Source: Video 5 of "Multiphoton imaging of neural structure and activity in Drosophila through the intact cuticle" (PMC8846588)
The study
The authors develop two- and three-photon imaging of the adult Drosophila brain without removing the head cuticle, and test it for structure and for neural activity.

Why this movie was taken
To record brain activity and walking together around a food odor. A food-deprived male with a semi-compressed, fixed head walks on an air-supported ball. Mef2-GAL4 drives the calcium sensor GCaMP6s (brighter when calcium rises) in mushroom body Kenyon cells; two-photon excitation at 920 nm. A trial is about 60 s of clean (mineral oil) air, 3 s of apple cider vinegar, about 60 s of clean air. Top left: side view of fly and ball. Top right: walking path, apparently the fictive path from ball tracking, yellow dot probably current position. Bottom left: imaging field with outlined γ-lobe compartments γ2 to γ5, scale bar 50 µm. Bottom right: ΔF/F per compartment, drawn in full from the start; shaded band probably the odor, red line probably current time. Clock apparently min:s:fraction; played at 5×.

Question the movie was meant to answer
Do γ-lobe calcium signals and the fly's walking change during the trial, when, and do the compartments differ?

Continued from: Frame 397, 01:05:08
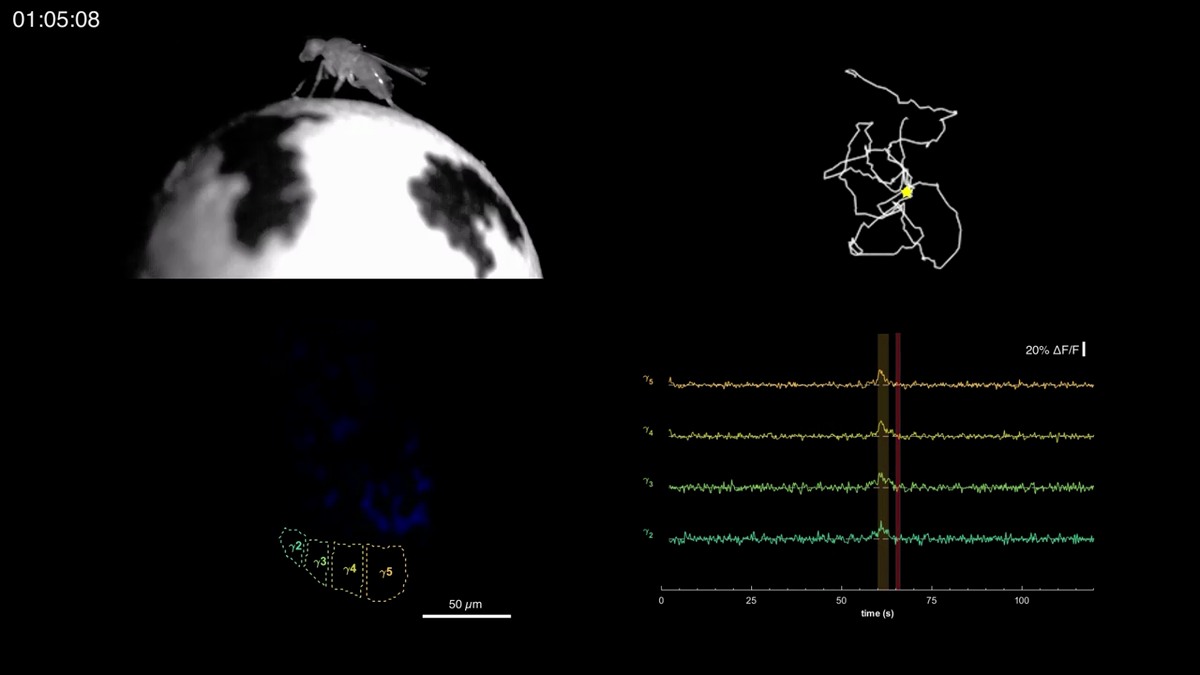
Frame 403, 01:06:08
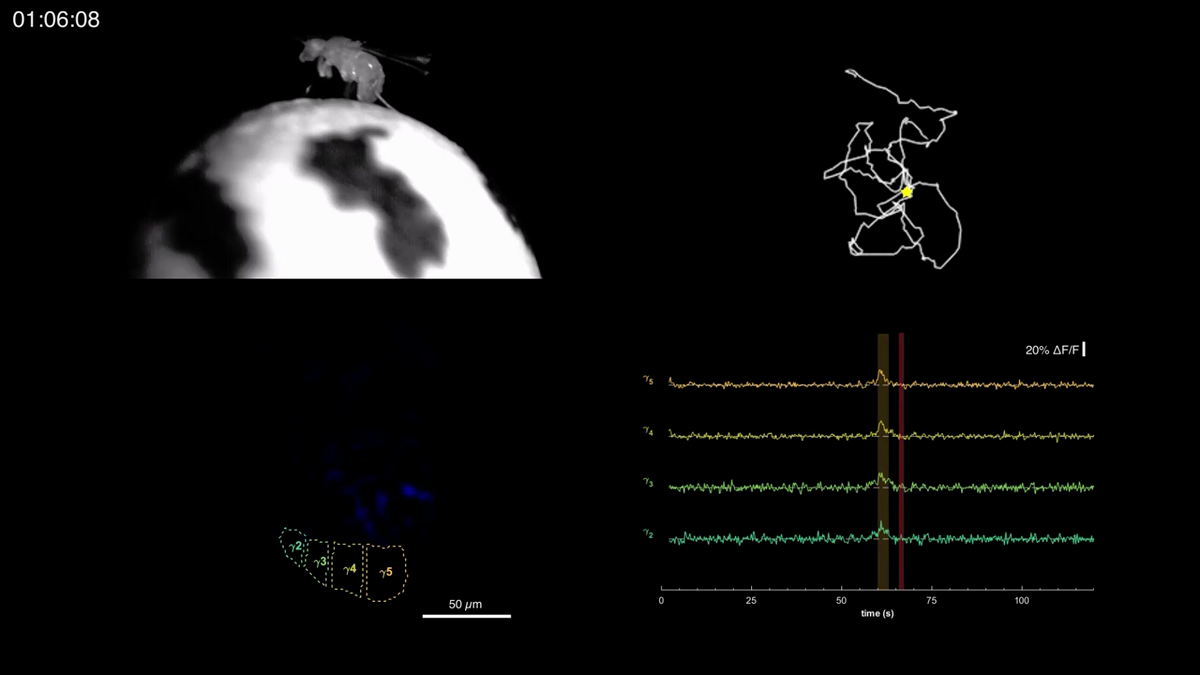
The fly pauses briefly and then turns sharply in clean air, about 3 to 4 s after the odor band ends. From 65.8 to 66.4 s its posture, the ball and the path barely change. By 66.8 s the ball has rolled well round, the hind leg is stretched back and the path has hooked sharply toward older ground. A quick left-right imbalance in descending drive to the legs probably produced the turn. In other work, walking flies that lose vinegar odor turn more and search locally for tens of seconds [PMC6103744]. This turn fits that, but the fly made similar ones before odor.

The γ Kenyon cell axons are back at baseline in all four compartments, so pooled γ-lobe calcium does not accompany the turn. If vinegar still influences steering, that influence probably persists downstream or in cells too few to detect here. The lobe in the imaging field is likewise down to its pre-odor level, but the panel holds the same picture from 66.4 to 66.8 s, so it cannot be timed against the turn.

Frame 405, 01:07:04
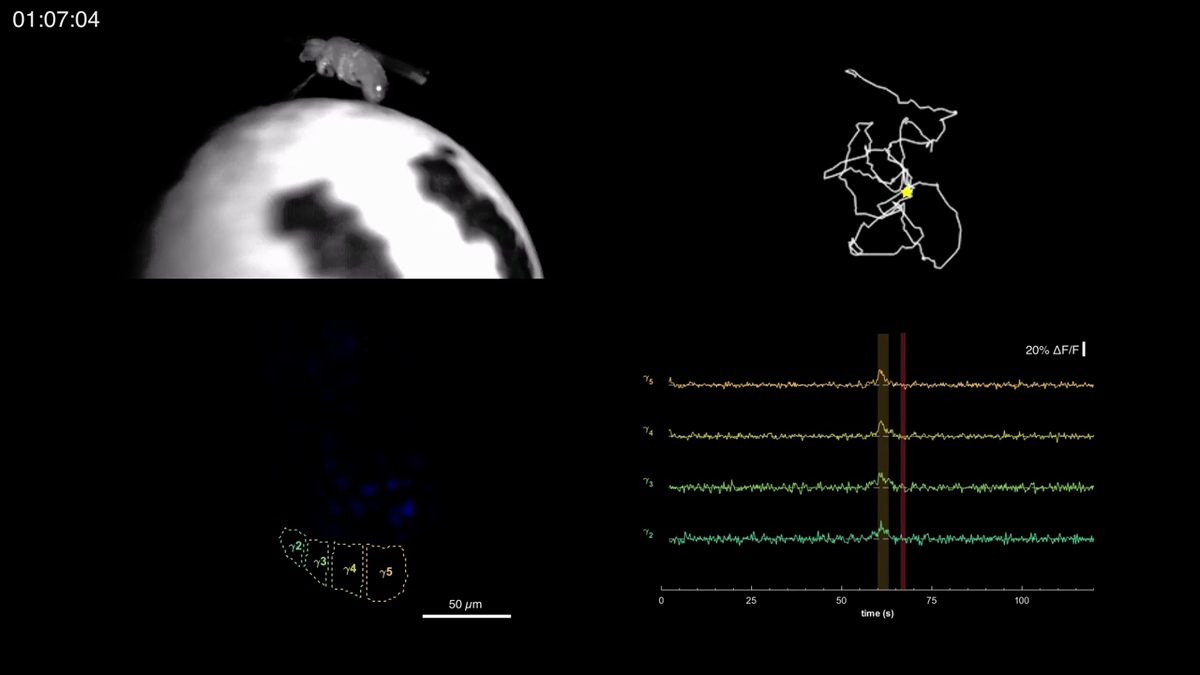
The fly continues the turn with little forward progress, about 4 s after the odor band ends. Between 66.8 and 67.4 s the ball swings round by roughly 45° under it, almost all of it about the vertical axis, while the path gains only a short piece at its tip. Much of this leg work therefore goes into rotating the ball beneath the body rather than carrying the fly forward. The hind leg that was stretched back is no longer extended and a foreleg now reaches ahead, as expected when legs alternate between pushing and swinging. Probably the left-right imbalance in descending drive persists across these steps. Such tight turning could belong to local search after odor loss, but the fly also turned sharply before vinegar.

The γ Kenyon cell axons stay at baseline in γ2–γ5, so the turn continues without a detectable return of the odor-period calcium rise. The weak lobe signal only changes its speckle pattern and gives no clear second response.

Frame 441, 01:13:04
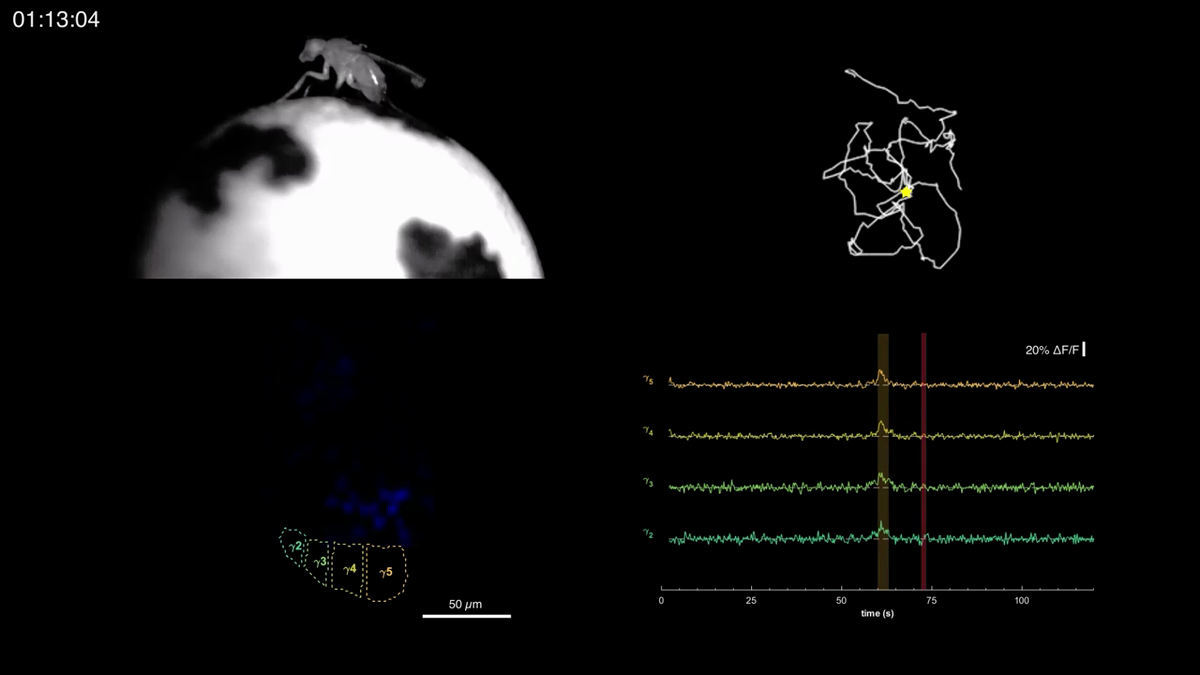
The fly changes from tight, low-travel stepping to a longer stride of walking, about 5 to 10 s after the odor band ends. From 67.4 to 69.4 s the ball turns slowly and the path gains only short pieces. From 70.4 s the ball rolls through much larger changes while the path still tangles around one spot, and only by 73.4 s does a fairly straight stretch leave it. Leg circuits probably receive stronger and more symmetric descending drive at the end, so stepping carries the fly forward instead of mostly turning it. The tangle fits local search after odor loss, but the fly built up from small to larger movements before vinegar too.

The γ Kenyon cell axons stay within baseline noise in γ2–γ5, so neither phase needs a renewed pooled calcium rise. The γ4–γ5 end of the lobe brightens around 71–72 s as the ball turns faster and is dimmer by 73.4 s. This is only about 5% of the odor-period rise, and the traces show at most a bump near their noise. A few active axons or slight brain motion could cause it.

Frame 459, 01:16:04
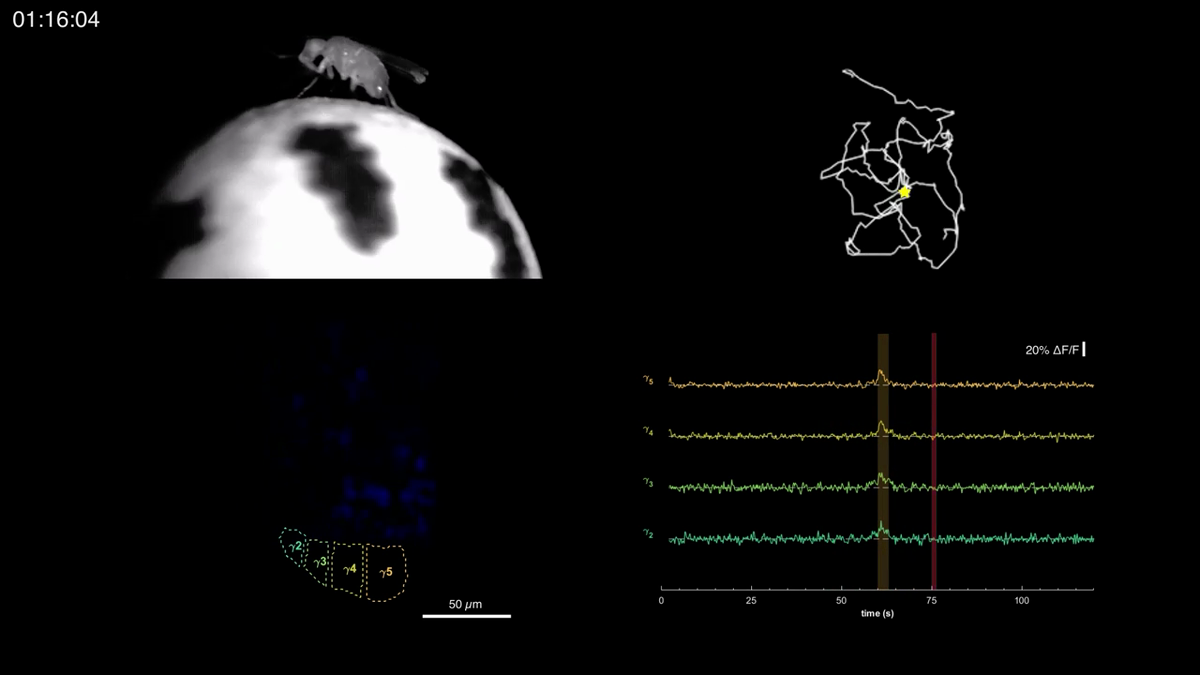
The fly's forward run was short-lived: it halts briefly, then resumes walking and curls back over ground it covered before vinegar, about 11 to 13 s after the odor band. From 73.4 to 73.8 s the ball still rolls well round, but by 74.4 s it has barely moved further. The ball then turns through large changes until 75.8 s and only a little by 76.4 s, as the path rejoins an older loop and ends in a small hook. The symmetric drive I inferred for the straight stretch therefore lasted a second or so at most before turning resumed. Recrossing old ground fits local search after odor loss, but the fly did the same in clean air beforehand. A foreleg may now be lifted ahead of the head, perhaps reaching or the start of grooming.

The γ Kenyon cell axons stay at baseline in γ2–γ5 through halt, restart and turn, so the single odor-period transient has not recurred. The weak lobe signal changes without following the bouts.

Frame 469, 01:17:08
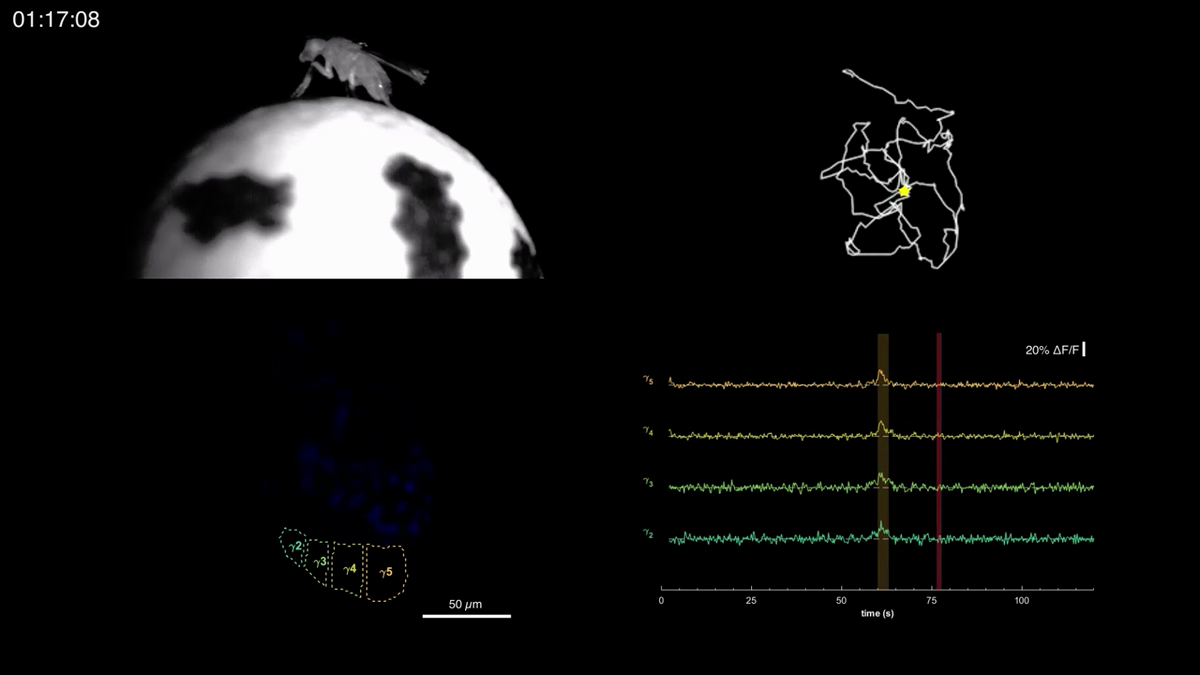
The fly turns nearly on the spot, swings partly back, then moves off slowly, about 13 to 15 s after the odor band. From 76.4 to 76.8 s the ball markings sweep toward the fly's rear by roughly 40° while the path gains nothing, so the legs are yawing the ball rather than carrying the fly forward. By 77.4 s the markings have come partway back toward the head, and by 77.8 s the ball has changed little more while the path has advanced a short stretch to rejoin an older loop. The left-right imbalance in descending drive therefore probably reverses within about half a second and then gives way to weaker, more forward stepping. The foreleg that seemed raised ahead of the head is now down, and forelegs reach to the ball, which favors a reach or swing over grooming, though a very brief bout could have been missed.

The γ Kenyon cell axons stay at baseline in γ2–γ5, so turning again proceeds without a pooled calcium rise. The weak lobe signal changes only in its speckle pattern.

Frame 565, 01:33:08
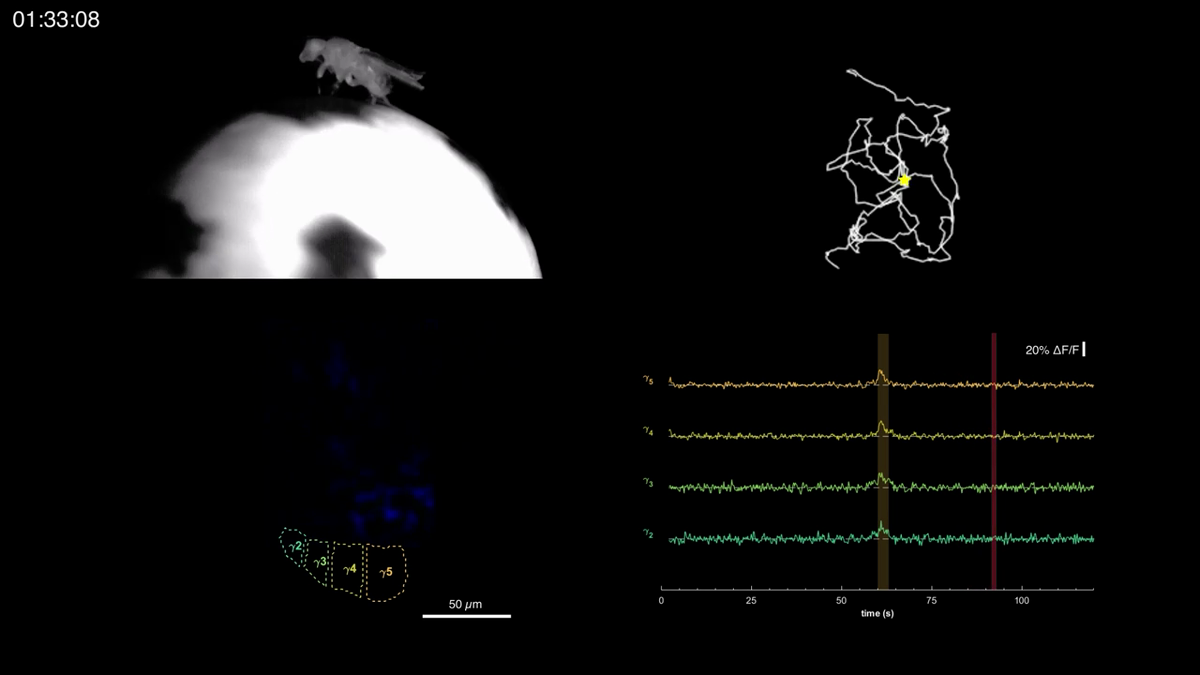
The fly crosses its old ground, knots its path tightly, then breaks outward and stops, about 15 to 31 s after the odor band. From 77.8 to about 84 s it walks along the edge of its earlier range, with small hesitations, and rejoins a corner it visited before odor. Until about 88.4 s it turns back and forth there: the ball swings through large yaw changes, out and back, while the path only thickens into a knot. Between 88.4 and 89.4 s a short straight run carries it beyond the earlier loops. It then halts until about 93.4 s with ball and path fixed and forelegs briefly lifted to the head, possibly grooming, before stepping again by 93.8 s. Descending drive probably shifted from strong turning to a brief forward push and then dropped out. The run could mark the end of local search after odor loss, but one outing cannot show that.

The γ Kenyon cell axons stay at baseline in γ2–γ5 through travel, turning and halt. The weak lobe signal waxes and wanes without following them.

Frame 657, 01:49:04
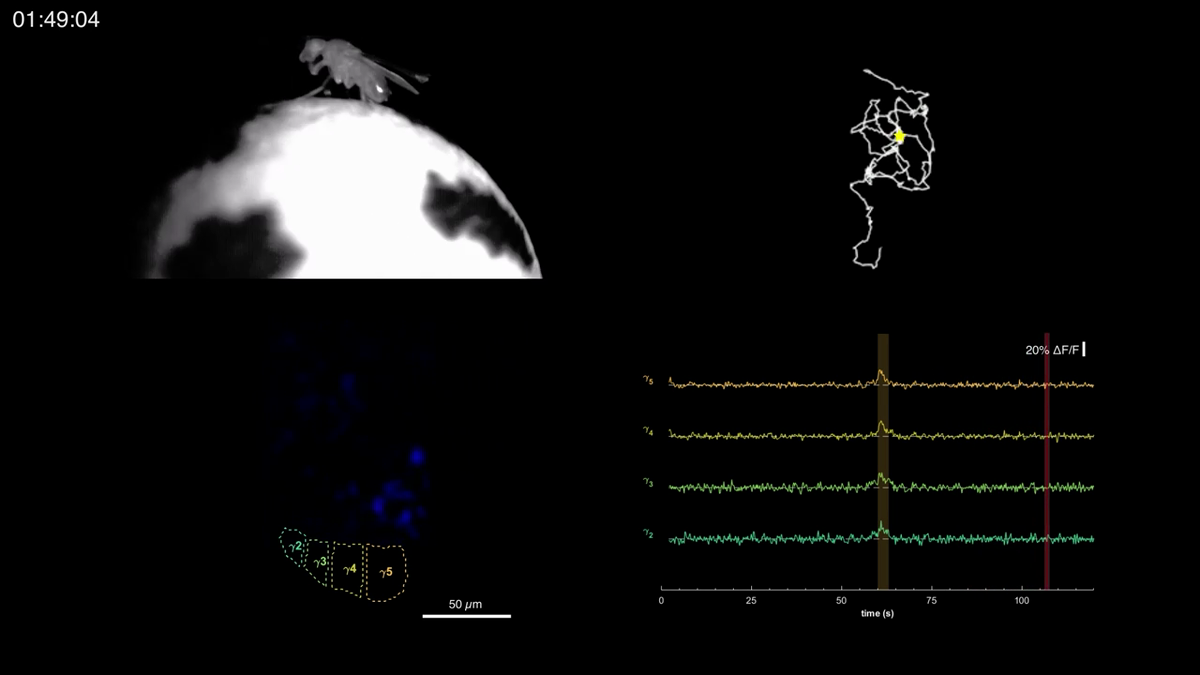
The fly carries its excursion well beyond the ground it had been recrossing, with a long stop on the way, about 31 to 46 s after odor. The ball rolls between 93.8 and 99.4 s while the path bends and gains a short outward stretch; the fly then slows to small shifts and stands almost still from about 101 to 105 s. By 106.4 s it is walking outward again, and by 109.4 s its path has swung through a broad U-turn. Descending drive probably dropped out and returned, first mainly forward, then with a left-right imbalance. This strengthens the idea that tight search has loosened, but the fly also began the trial with a fairly straight run, so fading odor influence is not the only explanation.

The γ Kenyon cell axons stay at baseline in γ2–γ5 through walk, stop and turn. The weak lobe signal is visible at 101.4 s in the standing fly and again at 109.4 s after walking resumes, so it still does not report movement. The trace cursor now lags the clock by 2–3 s, having led it by about 2 s at the start; the two agreed during the odor, so odor timing is not affected.

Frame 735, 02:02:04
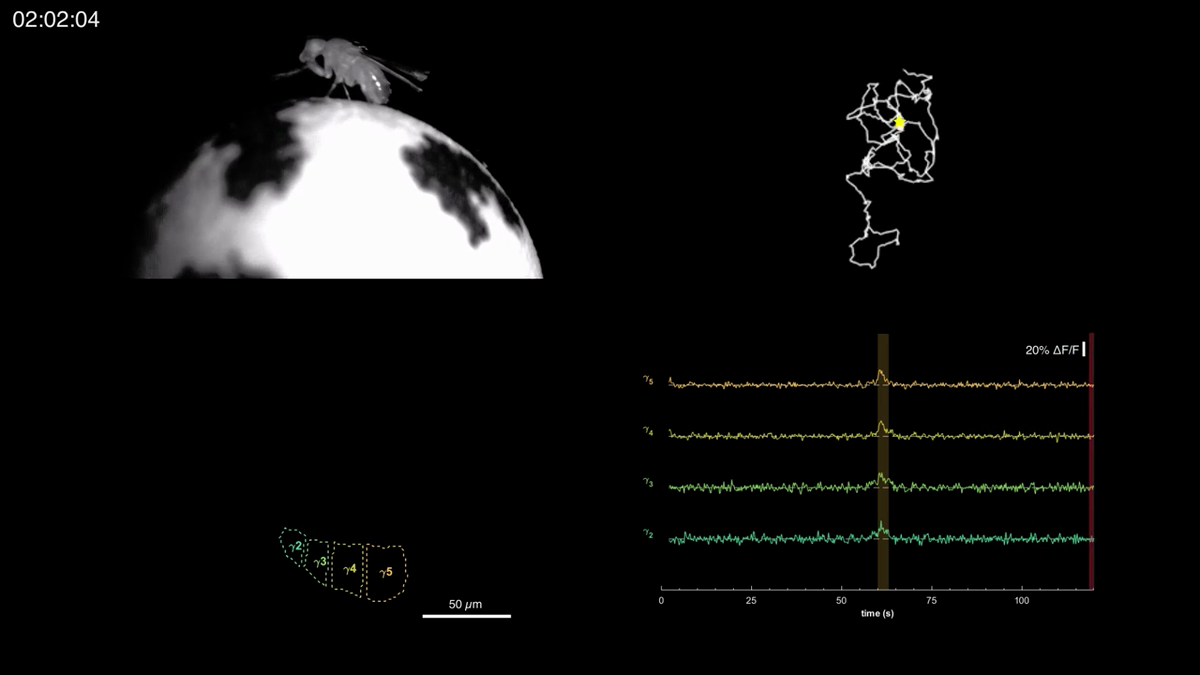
The fly finishes its outward search by closing a loop, then stops walking for the rest of the trial, nearly a minute after vinegar. The ball rolls through 113.4 s, and by 115.8 s the path has curled back to meet the outward track. From about 116.4 s the path is fixed and the ball only creeps, apart from the final path picture losing its opening run and being redrawn. The mid and hind legs stay planted while the forelegs keep being raised, reached forward and drawn back to the head, as in the halt before odor. This is probably foreleg rubbing or head grooming, so drive to stepping fell while the forelegs stayed active.

The γ Kenyon cell axons stay at baseline in γ2–γ5. The weak lobe signal is still visible at 117.8 s in the halted fly, again independent of walking; the empty last imaging field probably marks the end of data, not calcium loss.

Across the trial, only the odor period brings a clear γ-lobe transient, of similar peak size in all four compartments. The fly went from foreleg activity to stillness as odor began and walked again within about 1 s of its end, but spontaneous bouts before and after leave odor's influence on this fly's behavior unproven.

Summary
Γ Kenyon cell axons carry odor-driven activity, relayed by projection neurons, through compartments where dopaminergic and output neurons meet them. Brain and descending circuits, unseen here, start, stop and steer the legs.

In clean air (0–60 s) the hungry fly walked in spontaneous bouts. It paused near 4.5–6, 9–12, 23–25 and 30–32 s, and between them made loops and reversals that kept it local. GCaMP6s in γ2–γ5 stayed at baseline throughout, apart from a small rise in the traces in the last 3 s. At 47.4 s the fly stopped walking and, until 59.4 s, moved its forelegs repeatedly around the head, probably grooming. As vinegar began (about 60–63 s) its forelegs came down and it held nearly motionless. The γ lobe brightened at once and peaked within about 1 s; all four compartments rose by about 16–20% ΔF/F. The signal fell while odor was still on and reached baseline by 65.4 s.

Walking resumed from about 64 s. Tight turning and recrossing of old ground followed, then an outward run at 88–89 s, a 4 s halt, a longer excursion, and a final loop and halt by about 116 s. Calcium stayed at baseline after 65.4 s.

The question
Partly answered. γ-lobe calcium clearly changes once, with the odor: the traces and the imaging field both show it. The fly was not walking, so walking did not trigger it; flat traces during earlier bouts (00:24:08) and foreleg movement (00:51:08) agree. The compartments reach similar peaks. γ2 and γ3 stay nearer their peak at the end of the band than γ4 and γ5, but they are noisier and had already risen slightly before it, so a real difference is unproven; onset order cannot be resolved. Behavior changes throughout. It goes quiet at odor onset and restarts within about 1 s of odor offset (01:05:08), but similar stops, restarts and turns occurred before vinegar, so an odor effect is unproven. One trial cannot settle it. Cursor and clock drift apart by 2–3 s at the ends of the trial but agree at the odor.

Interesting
1. Foreleg movement gave way to stillness just as odor began, and walking followed its end. Odor may interrupt grooming and hold the fly still, and its loss may release search; coincidence or a valve cue is equally plausible. Freely walking flies instead run upwind during vinegar, though they stop briefly at valve clicks [PMC6103744]. Low confidence. Repeated trials with mineral-oil-only pulses and varied pulse lengths, scored by what the fly was doing at onset, would separate these.

2. The imaged signal has the shape of the medial lobe but lies beside the outlines, which are displaced. Its γ4–γ5 end is far brighter during odor although the normalized traces are similar, so brightness probably reflects how much sensor is in the plane, and β/β′ axons may add to it. Between odors the lobe flickers equally in walking and still flies, probably noise. Moderate confidence. A γ-specific driver with a structural reference channel would test this.

3. Local recrossing continued for over 20 s after odor, long after γ calcium returned to baseline, then gave way to a longer excursion. In freely walking flies, search after vinegar also lasts tens of seconds [PMC6103744]. A downstream memory of the odor might outlast Kenyon cell activity, but looping before vinegar makes ordinary wandering just as likely. Low confidence. Comparing search spread across vinegar and blank trials, in fed and starved flies, with Kenyon cell output silenced, would test it.

